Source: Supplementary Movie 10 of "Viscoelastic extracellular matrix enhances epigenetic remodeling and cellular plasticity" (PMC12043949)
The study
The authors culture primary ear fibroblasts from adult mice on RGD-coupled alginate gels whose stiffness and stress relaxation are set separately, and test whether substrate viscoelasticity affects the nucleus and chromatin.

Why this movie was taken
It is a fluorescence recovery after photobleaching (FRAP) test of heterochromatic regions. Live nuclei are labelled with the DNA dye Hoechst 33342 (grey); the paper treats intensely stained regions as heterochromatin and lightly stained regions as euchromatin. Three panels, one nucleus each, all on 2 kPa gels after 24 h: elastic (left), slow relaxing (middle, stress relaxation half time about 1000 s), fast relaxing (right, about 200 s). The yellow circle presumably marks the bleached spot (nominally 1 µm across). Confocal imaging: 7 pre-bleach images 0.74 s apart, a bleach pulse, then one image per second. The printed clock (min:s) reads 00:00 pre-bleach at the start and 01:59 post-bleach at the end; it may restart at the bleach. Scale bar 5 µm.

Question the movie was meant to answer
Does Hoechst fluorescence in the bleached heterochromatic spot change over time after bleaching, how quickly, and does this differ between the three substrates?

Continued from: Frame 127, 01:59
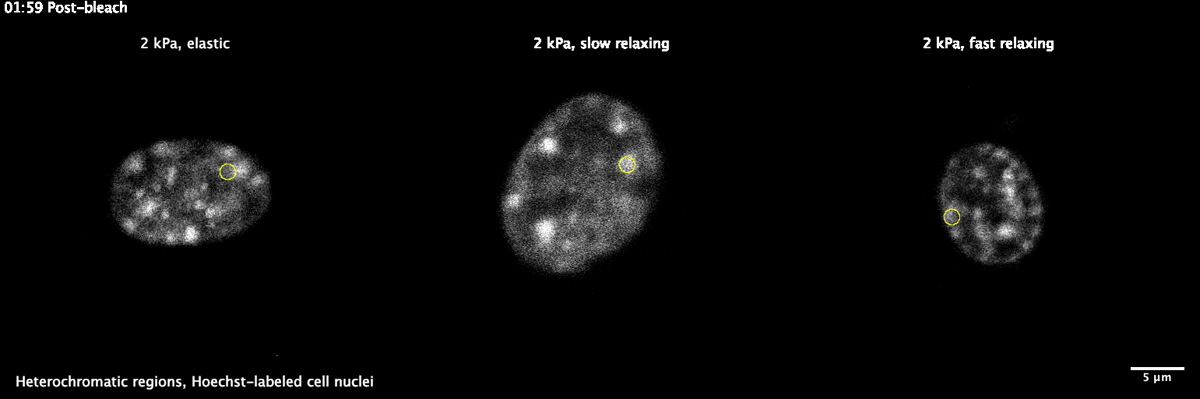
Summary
The living fibroblast nuclei pack AT-rich satellite DNA (PMC8699862) into chromocenters, where Hoechst concentrates by reversible binding. Before the bleach (00:00 to 00:06 on the first clock), the chromocenters hold steady. The pulse removes most Hoechst signal from one dense region per nucleus and dims its immediate surroundings, presumably leaving the DNA in place. All three targets begin to recover within five seconds, rise fastest over the first 20 s or so, and then slow. By 01:59 the slow-relaxing and fast-relaxing targets have each regained about 60 to 65% of the lost signal and the elastic-gel target about 35%. The elastic-gel nucleus turns by about 3.6 degrees between roughly 00:35 and 01:00 and shifts by 0.2 to 0.3 µm; its foci also vary in contrast around 01:26, probably from height or tilt changes. The fast-relaxing nucleus turns by about 4 degrees by 01:26. In each nucleus the chromocenters move as one nearly rigid pattern. Bleached dye probably leaves its DNA sites over seconds to tens of seconds while intact dye binds and releases on its way in, all within chromatin that barely rearranges on a scale of about a micrometre over two minutes.

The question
Yes, Hoechst signal in the bleached heterochromatin rises on all three gels, partially and over tens of seconds. Corrected for the signal of the rest of the nucleus, the share of the loss recovered on elastic, slow-relaxing and fast-relaxing gels is about 10, 11 and 12% at 3 to 5 s; 24, 35 and 34% at about 20 s; 32, 51 and 49% at about 48 s; and 35, 61 and 64% at the end. Half of each final gain is reached after roughly 10 to 20 s, earliest on the elastic gel and latest on the fast-relaxing gel, which keeps rising until about 01:40. Single frames hide much of this, especially in the fast-relaxing nucleus, whose target started lowest and whose signal fades by nearly a fifth.

The elastic-gel target recovers least in this movie, but that is not a substrate effect: there is one nucleus per gel, the elastic-gel nucleus moves and changes focus, and the fast-relaxing target lies at the nuclear edge. Pre-bleach saturation in the elastic and slow-relaxing targets makes their recovered shares upper estimates. Return of dye from a reversible dark state could add to the earliest rise. Normalised curves from many nuclei are needed.

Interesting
First, the slow-relaxing nucleus spreads its prominent chromocenters far apart, over a section of about 184 µm² against 123 and 78 µm² on the elastic and fast-relaxing gels, while a simple threshold finds about 15 foci in each section. The different look could reflect nuclear size, ploidy, cell-cycle stage, chromocenter clustering or focal plane. I am sure of the areas, but not of the cause, and counts in one plane are rough. Three-dimensional chromocenter counts with satellite FISH, DNA content and a cycle marker, across many nuclei, would test it.

Second, the slow-relaxing target refills evenly, centre and rim together, and reappears in its original place without a visible front. This suggests dye binding throughout a chromocenter that stayed put, more than chromatin sliding in. My confidence is moderate, because blur could hide a front. Bleaching half a chromocenter, alongside FRAP of H2B and HP1α, would separate dye exchange from movement of histones or heterochromatin proteins.

Third, a faint Hoechst-like signal just outside the fast-relaxing nucleus persists from 00:00 to 01:59 but fades by roughly two thirds, much more than the nucleus does, although display cut-off near black may exaggerate this. It could be a micronucleus, an out-of-focus nuclear lobe, a neighbouring cell or background. My confidence is low. A z-stack with lamin and membrane labels would show whether it is enclosed DNA in the same cell.

